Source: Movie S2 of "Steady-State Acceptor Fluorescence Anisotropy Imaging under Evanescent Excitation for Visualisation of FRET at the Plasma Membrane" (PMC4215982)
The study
The authors combine TIRF microscopy, which excites only fluorophores close to the coverslip, with acceptor fluorescence anisotropy to image FRET at the plasma membrane of live cultured cells. They use the Raichu-Cdc42 biosensor (eGFP donor, mRFP1 acceptor), which is designed to fold and undergo FRET when its Cdc42 is GTP-bound.

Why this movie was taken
It is part of a drug test. HCC1954 human breast carcinoma cells transiently expressing the biosensor were serum-starved for 24 h and imaged live at 37°C before (0 min) and after adding 30 µM ML141, a Cdc42 inhibitor. Images were taken every 5 min for 60 min (200 ms exposure). The single panel is a calculated map, not raw fluorescence: colour gives acceptor anisotropy from 0 (red) through yellow and cyan to 0.4 (blue). Lower anisotropy means more FRET. Background is masked black. Axis numbers appear to be pixels; no scale bar is shown. Movie S1 is the companion intensity movie.

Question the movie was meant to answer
Does the biosensor's acceptor anisotropy at the plasma membrane change over time after the inhibitor is added, and if so when and where in the cell?

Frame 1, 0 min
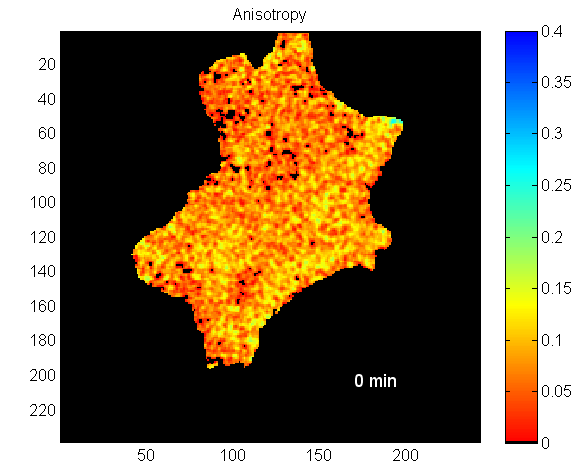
This breast carcinoma cell carries Raichu-Cdc42 at its adherent membrane, where the sensor competes for the same regulators as the cell's own Cdc42. Exchange factors load Cdc42 with GTP, and GTPase-activating proteins drive hydrolysis back to GDP. In the Raichu design, GTP-bound Cdc42 grips a PAK-derived binding domain in the same chain, folding eGFP close to mRFP1. Energy passed to a differently oriented mRFP1 is emitted depolarised, so low acceptor anisotropy reports the folded, active-like state. ML141, known to block nucleotide binding by Cdc42, should shift sensors towards the open form and raise anisotropy.

Before the drug, the sensor already transfers energy across nearly the whole spread, multi-lobed footprint, with most values around 0.05–0.12. This suggests substantial Cdc42 activity despite serum starvation, perhaps sustained by HCC1954's HER2 amplification or by adhesion, although the unfolded sensor may also have some basal FRET. One broad lobe and its neck read lowest, while the central body and concave margin read somewhat higher. One pointed corner reaches about 0.25, possibly a patch of less active sensor, but dim edge pixels are noisy. The scattered blank pixels within the cell are probably values at or below zero, or masked, rather than membrane gaps.

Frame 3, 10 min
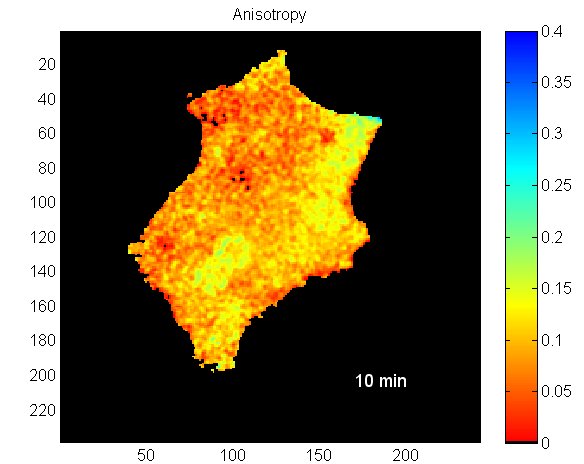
Some of the Cdc42 sensor has probably shifted to its open, low-FRET form within minutes of ML141 addition. Anisotropy rises from about 0.08 to 0.12–0.13 along the flank below the pointed corner and in a patch of the lower cell body, with single spots near 0.2; the lower protrusion rises less, and the central body only from about 0.08 to 0.09–0.1. Most of this appears by 5 min and then eases slightly by 10 min, so the response is fast and partial. ML141 is known as a Cdc42-selective inhibitor of guanine nucleotide binding [PMC4641600]. Because the high patches persist, simple pixel noise is less likely. However, the companion intensity movie shows the same cell more than twice as bright at 5 min as before the drug, and brightest along this flank, so refocusing or altered illumination could account for part of the first step.

The upper lobe and adjoining body remain low, around 0.05–0.08, so sensor there still transfers energy. The cell keeps its shape. In the intensity movie the lobe stays spread and the neighbouring process still runs out of view at unchanged width, so their ragged loss from the map is dim membrane dropping out of the mask, not retraction. Nothing yet suggests that Cdc42 inhibition changes protrusion.

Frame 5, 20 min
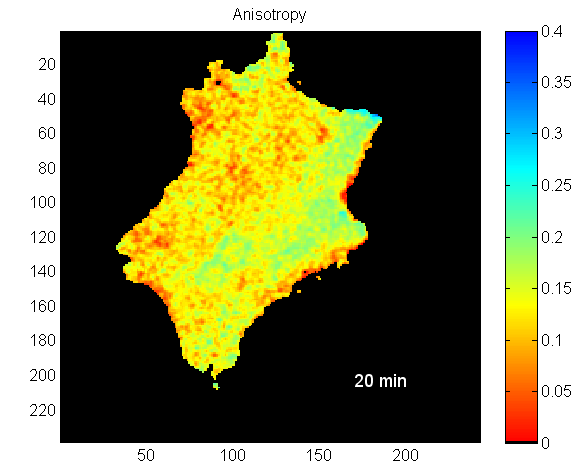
The sensor's loss of FRET now spreads from patches to most of the adherent membrane, as expected if ML141 keeps Cdc42 from holding the nucleotide it needs to grip the PAK-derived domain. The upper lobe and central body, mostly near 0.05–0.1 at 10 min, start to rise by 15 min and reach about 0.1–0.14 by 20 min. The earlier patches climb to about 0.16–0.2 and join into a band from the lower body along the flank. The uneven rise may reflect local differences in exchange factor and GAP activity, although the band also follows the brighter-lit side of the cell. Bleaching is not an obvious cause so far, because in the companion intensity movie the cell is as bright at 20 min as at 5 min; focus drift remains possible, since brightness dips at 15 min and then recovers.

Low values persist along the lower margin and concave notch, perhaps from residual activity, though edge misalignment between polarisation channels could produce this rim.

The cell holds its outline through this FRET loss. The upper process and its neighbouring lobe, which fill back into the map, were present in the intensity movie throughout, so this is recovered signal rather than new protrusion. Loss of folded sensor has not yet been followed by visible withdrawal.

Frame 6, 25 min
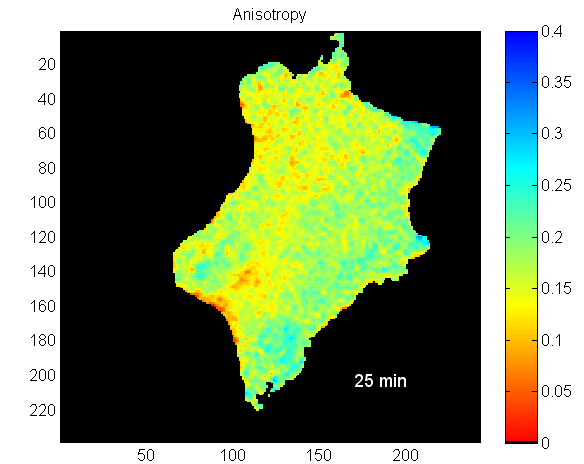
The Cdc42 sensor loses FRET across almost the whole adherent membrane, the broadest step so far. The central body and upper lobe rise from about 0.1–0.14 to 0.14–0.18, and the left lobe catches up at about 0.18–0.2. The lower protrusion reaches about 0.2–0.25. The most resistant regions have now joined in, consistent with ML141 progressively emptying Cdc42 of nucleotide, although anisotropy does not give the fraction of open sensor directly. The whole footprint also shifts across the field in this interval, and its lighting changes with it: in the companion intensity movie the left lobe brightens by about half while the upper-right corner dims by about a quarter. Altered focus or illumination therefore probably contributes to this jump and to its pattern.

The low rim along the right notch and lower margin largely disappears, which favours channel misalignment over the residual activity I suggested. One inner patch near the left lobe runs against the trend, falling from about 0.13 to 0.11. It read higher than the central body until 15 min and had drawn level by 20 min, so a reversal that coincides with the shift is more likely optical than local refolding of the sensor.

The cell's outline barely changes. The rounder upper lobe and longer lower tip in the map are dim membrane that was already present in the intensity movie, and the lower process continues out of view.

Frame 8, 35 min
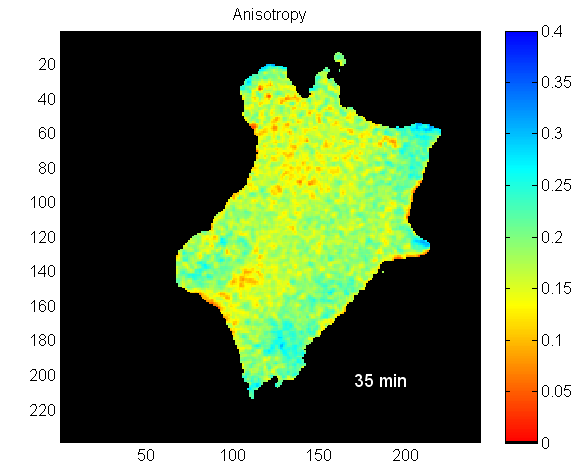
The Cdc42 sensor opens more slowly now, with much of the adherent membrane at about 0.15–0.2. The central body and upper lobes hold or dip slightly at 30 min, then recover with a small gain by 35 min. The dip coincides with the cell appearing slightly brighter in the companion intensity movie, so it may be optical rather than a real pause. The left lobe still rises, to about 0.2, and the upper-right corner holds at about 0.22–0.25. The inner patch beside the left lobe stays near 0.11–0.12, so it is a lasting local difference, perhaps residual activity, sensor on internal membrane, or an optical change left by the earlier shift of the field.

The cell begins to draw in at a few margins. The notch between the upper lobes deepens, the fine fringe below the pointed spike fades to leave a smooth lower-right edge, and a brighter ridge forms between the spike and the corner. Contractility pulling membrane between remaining adhesions could do this, with reduced Cdc42-driven protrusion contributing. The upper process does not withdraw: it still runs out of view at nearly the same width, and its thin, broken appearance in the map is dim membrane falling below the mask.

The low notch rim returns, and high upper edges oppose low lower ones, again fitting channel misalignment.

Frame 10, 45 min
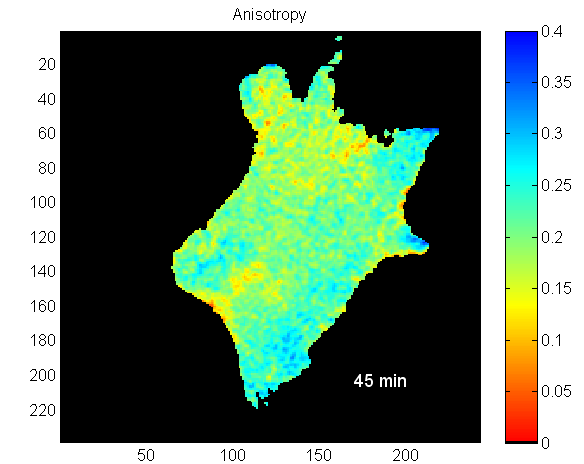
The Cdc42 sensor keeps opening. The central body rises from about 0.15–0.18 to 0.18–0.22, mostly by 40 min with little added by 45 min, while the lower protrusion and upper-right corner reach about 0.25–0.3. Even the inner patch beside the left lobe rises from about 0.12 to 0.15, in step with the rest of the cell, so its sensor probably responds too from a lower reading. Continued nucleotide loss from Cdc42 under ML141 could explain this slow, cell-wide rise. Gradual donor bleaching could as well, because directly excited mRFP1 would then contribute more of the acceptor signal. In the companion intensity movie the cell has dimmed by about a quarter since 30 min, which fits bleaching, lost sensitised emission or membrane leaving the evanescent field.

Withdrawal starts in earnest along the upper margin between the upper process and that corner. From 40 min the even membrane there breaks into a dim, stranded zone, and the map's edge turns ragged and indents next to a small patch that stays near 0.1–0.15, so withdrawal again does not track local sensor opening. The strands may be retraction fibres left as the body pulls back. The notch between the upper lobes deepens further. The upper and lower processes themselves persist and run out of view; their broken or lengthened tips in the map follow the mask, not extension.

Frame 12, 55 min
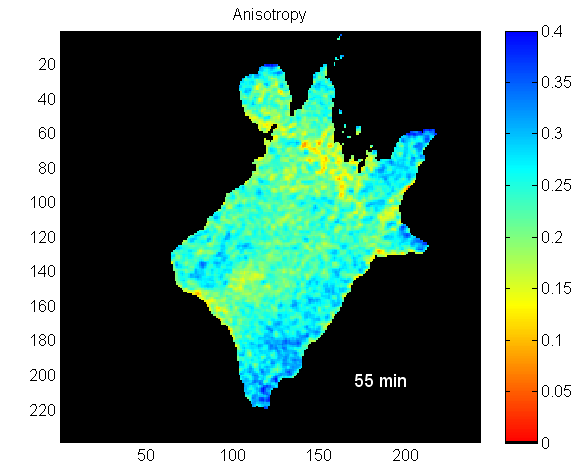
The Cdc42 sensor keeps opening across the adherent membrane, with no plateau yet: the central body gains little by 50 min, then climbs to about 0.2–0.25 by 55 min, and the lower protrusion and upper-right corner reach about 0.28–0.33. The inner patch beside the left lobe rises to about 0.17–0.2 but stays lower than its surroundings by the same margin as before, so its sensor follows the cell-wide rise rather than catching up. Continuing ML141 action fits, although donor bleaching would also produce such a cell-wide gain, and the cell is dimming in the companion intensity movie.

The upper margin retracts markedly between the upper process and the corner. It leaves a dim, stranded veil of membrane that the map shows only as small islands, probably retraction fibres or thin membrane still adhering. The low patch behind it broadens by 50 min, then lies further inward as a band near 0.1–0.15, following the retreating edge. Folded sensor may persist there through local exchange factor activity, but the band lies on the textured, dimming membrane of the front, so folding or lifting could distort the reading. The left upper lobe's neck narrows by 55 min, and clefts begin to separate the corner from the pointed spike, probably by contraction or detachment. The lower process still runs out of view, so withdrawal remains local; its fuller tip in the map is not new extension.

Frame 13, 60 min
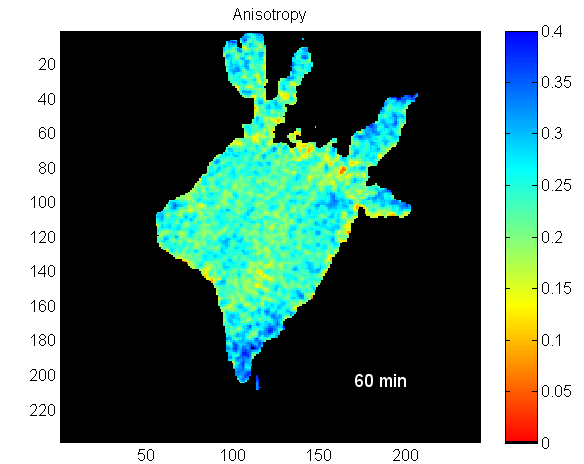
The Cdc42 sensor ends the hour mostly in its open, low-FRET form, if ML141 is the cause of the rise. The central body changes little over this step, staying near 0.22–0.26, against about 0.05–0.12 before ML141. In another cell line and microscope, Raichu-Cdc42 read 0.125 through energy transfer and 0.263 when mRFP1 was excited directly [PMC3323588], so these values approach those expected with little FRET. The inner patch beside the left lobe now blends into its surroundings, and the low band behind the upper margin shrinks to spots near 0.05–0.15 along that edge. The footprint shifts across the field again in this step, so the patch's disappearance, like its appearance, may be optical. This cell alone cannot exclude bleaching or a vehicle effect, and it has dimmed by about half since 30 min in the companion intensity movie.

Withdrawal now dominates. The lower process, which ran out of view until now, ends in a short forked tip, so this tail has probably detached and recoiled or lifted from the coverslip. The trunk shared by the two upper lobes narrows to about half, and clefts isolate the upper-right corner and the pointed spike into narrow arms that are barely joined to the body. Contractility probably pulls membrane in between remaining adhesions, with reduced Cdc42-driven protrusion possibly slowing refilling. The arms read high, about 0.25–0.32, while the retreating upper margin holds the lowest spots, so retraction still does not map onto sensor opening.

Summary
Raichu-Cdc42 at the adherent membrane cycles between a folded, GTP-bound form and an open form, set by exchange factors and GTPase-activating proteins. The folded form passes energy from eGFP to mRFP1, whose emission is then depolarised. Before ML141, anisotropy is about 0.05–0.12 across most of this cell, suggesting much folded sensor despite serum starvation, though basal FRET may contribute. By 5–10 min, anisotropy rises modestly, to about 0.12–0.13, mainly along the right flank and in a lower-body patch. By 20 min the rise reaches most of the footprint, and by 35 min much of it reads 0.15–0.2. After a brief dip around 30 min it continues, to 0.18–0.22 in the central body at 45 min and 0.22–0.26 by 60 min. The lower protrusion and right-hand arms end near 0.25–0.32. ML141 emptying Cdc42 of nucleotide would produce this loss of FRET. The companion intensity movie shows that the outline hardly changes for the first 25 min or so; early ragged edges in the map are dim membrane outside the mask. The notch between the upper lobes then deepens, the upper margin pulls back from about 40 min leaving a dim, stranded zone, and by 60 min narrow arms remain and the lower tail has withdrawn or lifted.

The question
Yes: acceptor anisotropy rises across the imaged membrane, about threefold in the central body. It starts by 5–10 min, is widespread by 20 min, steps up at 25 min and is still high at 60 min, with little change over the last 5 min. The right flank and lower-body patch lead, the lower protrusion and right corner reach the highest values, and the upper lobe lags at first. The inner patch beside the left lobe does not simply lag: it starts above the central body, drops below it when the field shifts at 25 min and recovers when the field shifts again. Frames 0, 20, 35, 45 and 60 min show this. The movie shows when the change happens more securely than where, and attributes it to Cdc42 inhibition only partly. It shows one cell, one pre-drug frame and no vehicle control; the cell more than doubles in brightness between 0 and 5 min, jumps across the field at 25 and 60 min, and dims by about half after 30 min. Focus, illumination or bleaching could therefore contribute, although bleaching is not evident between 5 and 20 min.

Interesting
1. Sensor along the right flank and in the lower body loses FRET first. This membrane may have more GAP activity or less exchange factor, but the pattern follows the brighter side of the cell until 20 min, and that match disappears once the field shifts. Confidence is moderate for the early pattern, low for the cause. Test with constitutively active and non-binding sensors, direct mRFP1 excitation, and donor lifetime imaging.

2. Low-anisotropy spots follow the retreating upper margin between 45 and 60 min. Folded sensor may persist there through local exchange factor activity, or membrane folding, lifting and channel misalignment may mimic it. Confidence is low. Test with the same mutant sensors, a membrane marker and re-registered channels.

3. The cell holds its outline through the early FRET loss and draws in between persistent arms only later, from about 35–40 min. Withdrawal may follow from lost Cdc42-driven protrusion with a delay, while contractility pulls membrane in between adhesions, or it may be independent of the drug. Confidence is high for the shape change, low for the mechanism. Test with vehicle controls, paxillin imaging, and myosin or Rac inhibition.

